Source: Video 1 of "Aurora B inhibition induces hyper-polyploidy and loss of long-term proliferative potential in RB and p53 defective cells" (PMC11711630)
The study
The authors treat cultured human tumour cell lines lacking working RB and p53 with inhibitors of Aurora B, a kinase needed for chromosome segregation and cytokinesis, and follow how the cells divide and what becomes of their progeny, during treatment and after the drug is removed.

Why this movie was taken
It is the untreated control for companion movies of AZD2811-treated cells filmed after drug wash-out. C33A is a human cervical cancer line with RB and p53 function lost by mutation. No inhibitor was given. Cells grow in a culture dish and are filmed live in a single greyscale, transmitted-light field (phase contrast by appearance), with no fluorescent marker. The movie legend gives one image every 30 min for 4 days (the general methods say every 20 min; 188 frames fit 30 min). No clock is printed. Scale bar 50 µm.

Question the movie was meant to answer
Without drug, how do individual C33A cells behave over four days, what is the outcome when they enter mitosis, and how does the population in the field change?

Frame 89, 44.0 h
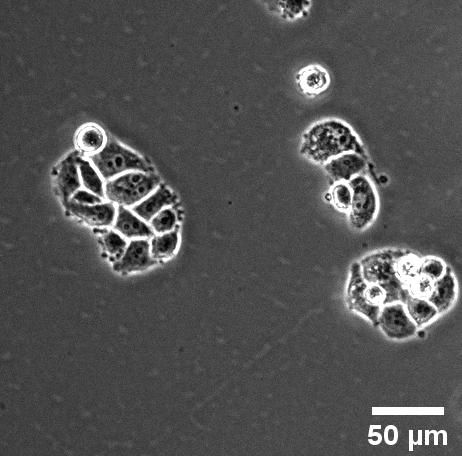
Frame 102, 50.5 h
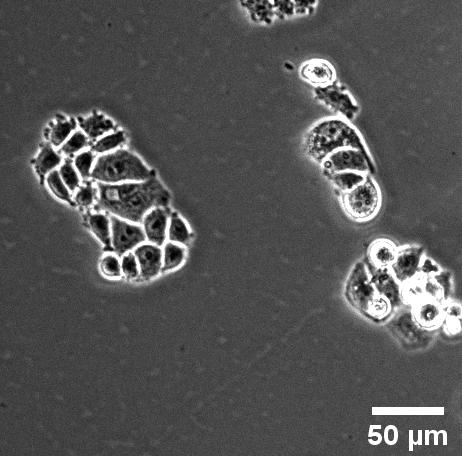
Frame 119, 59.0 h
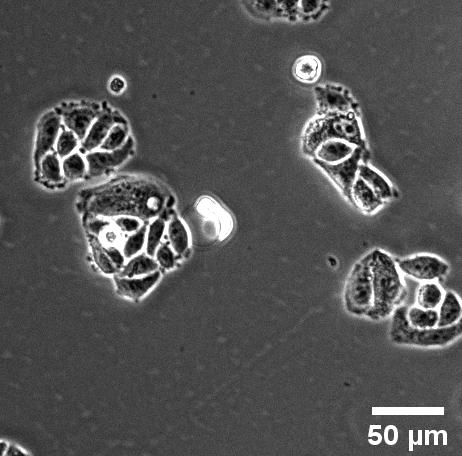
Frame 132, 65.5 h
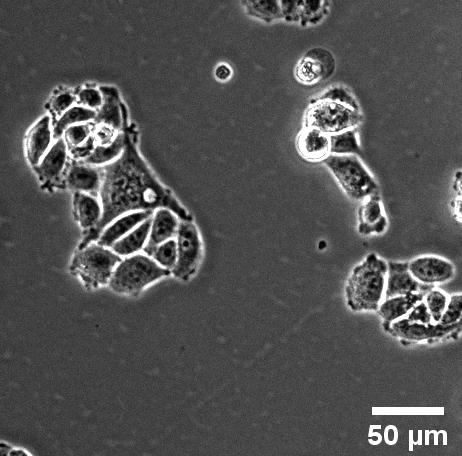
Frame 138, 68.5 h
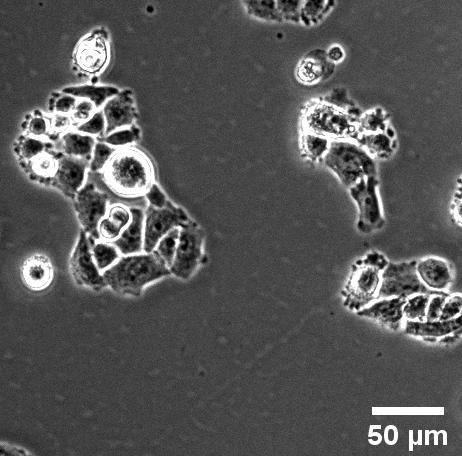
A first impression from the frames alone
The giant cell appears to form during the film, around a neighbour's mitosis, possibly by fusion or failed cytokinesis. Seen: at 44-50.5 h two adjacent cells, one vacuole-bearing, are somewhat larger than their neighbours, but neither has the later giant's spread area. The neighbour becomes a sphere at 51.5 h, bright rounded bodies overlie the vacuole-bearing cell at 52.5-53 h, and by 55-56 h one much larger flat cell with the vacuole occupies the site. That cell later rounds to about 28 µm, against 17-22 µm for ordinary spheres. Inference: the vacuole-bearing cell may have fused with a mitotic product, engulfed one, or entered and left mitosis undivided under the overlap. Simple flattening into the new gap could explain the area but not easily the later sphere volume, although growth before mitosis would add some. Established: cytokinesis failure and fusion both create tetraploid cells, and lack of p53 lets them cycle. The movie may therefore catch spontaneous polyploidisation in an untreated control, the outcome the drug is meant to cause.

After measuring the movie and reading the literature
An untreated giant cell, perhaps from botched division
In the drug-free control film, two sister cells already two to three times their neighbours' area are replaced within about three hours by one giant cell, possibly because two division products that had a border between them merged again, but this was seen once and without any DNA or membrane label.

What would settle the claim cannot be tested here: the film has no DNA or membrane label, one frame per half hour, and bright bodies over the site. There is one event, in one lineage.

The giant cell does appear within the film, between 51.5 and 55 h. Its history differs from the reader's account. The two neighbouring cells are sisters: their large mother rounds at 35.5 h and divides in two at 36 h. Just before the event they cover about 730 and 1010 um2, against 310-410 for two neighbours. The upper sister's mitotic sphere has about twice an ordinary sphere's volume, as a halo-inflated estimate. Enlargement therefore came before the window.

At 51.5 h the upper sister is a sphere. At 52.0 h the island tears, only a dome remains, and the sphere cannot be found. Bright bodies follow. At 53.0-53.5 h two dark compartments lie side by side, one of them new. The lowest bright ridge between them is 206 and 194; afterwards, inside the giant, it is 45-78 in 8 of 8 seed pairs. D1|D2 sisters (152-173, 4 of 4) and ordinary neighbours (132-247, 8 of 8) keep their ridges. One control goes the other way: the two enlarged sisters, certainly separate cells, read only 79-111 at 50-51 h because their border was incomplete. Loss of a visible border is thus suggestive, not proof of merging.

I favour failed division with re-merging products, at about 45 %. The giant's next mitosis again gives a burst, three bright bodies and a flat giant, and one drug-treated giant in Video 3 looks alike, while one bipolar and one tripolar division there keep separate daughters. Contraction and re-spreading of an already large cell, with loss of its sister, is a serious rival: that cell already had nearly as many dark spots as the giant, and 15 h of growth preceded the larger sphere. Fusion of the sisters also fits, since the giant's area matches their sum.

The paper plots small failed and multipolar fractions for untreated C33A (Figs 2B, 3E) and shows this field unmarked in Fig. 3B. Re-fusion after multi-daughter division is reported in confined HeLa, and spontaneous tripolar mitosis with polyploid progeny in MCF10A. What remains new is one pedigree in an untreated control, a known kind of event. Labelled nuclei and membranes at 5 min intervals would decide.

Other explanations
1. V contracted when the island tore, then re-spread and grew, while U detached or died: 27 %. For: the tear at 52.0 h; floating spheres and debris are common; V already 1010 um2 with many dark spots; 15 h of growth before G's sphere. Against: new compartment F; G's sphere about 1.6-2.3 times U's volume.
2. Fusion of V with U or a product of U: 22 %. For: G's area is close to U+V; no separate flat progeny of U can be assigned. Against: contact is hidden; at least one bright body stays outside G.
3. Engulfment (entosis): 5 %. The bright vacuole could hold a cell, but V had a vacuole beforehand and no entry is seen.
4. Drift, splice or focus artefact: about 1 %. Registration stable, no duplicate frames in 98-121.

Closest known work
PMC3382600 (passages opened), nearest: confined HeLa; daughters of multi-daughter divisions sometimes re-fuse before the next cycle; <1 % multi-daughter unconfined. Same: products apparently re-merge. Differs: confinement, cell line.
PMC13325660 (passages opened): spontaneous tripolar mitosis in unperturbed MCF10A (about 1-2 %), with polyploid progeny attributed to cytokinesis failure. Same: no drug. Differs: genomic evidence, other line.
PMC6721694 (passages opened): heat-stressed MGC-803 and MCF-7; slippage, cytokinesis failure and fusion yield polyploid cells; slippage rare but spontaneous in controls.
PMC4891019 and PMC9957731: abstracts only.
Left as new: one traced pedigree in drug-free C33A, from an enlarged mother to a giant that apparently fails again.

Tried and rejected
Seeded watershed leaked and was dropped for hand outlines. First circle fit had poor edge agreement; both fits are quoted. U could not be found at 52.0 h by contrast changes or whole-field viewing. F as a displaced neighbour D, E or j: rejected, these stay in place. P's origin before about 20 h was not resolved. Straight-line border peaks were confounded by the vacuole, so a lowest-ridge test was added; it separates T|F from G but reads low for U|V as well.

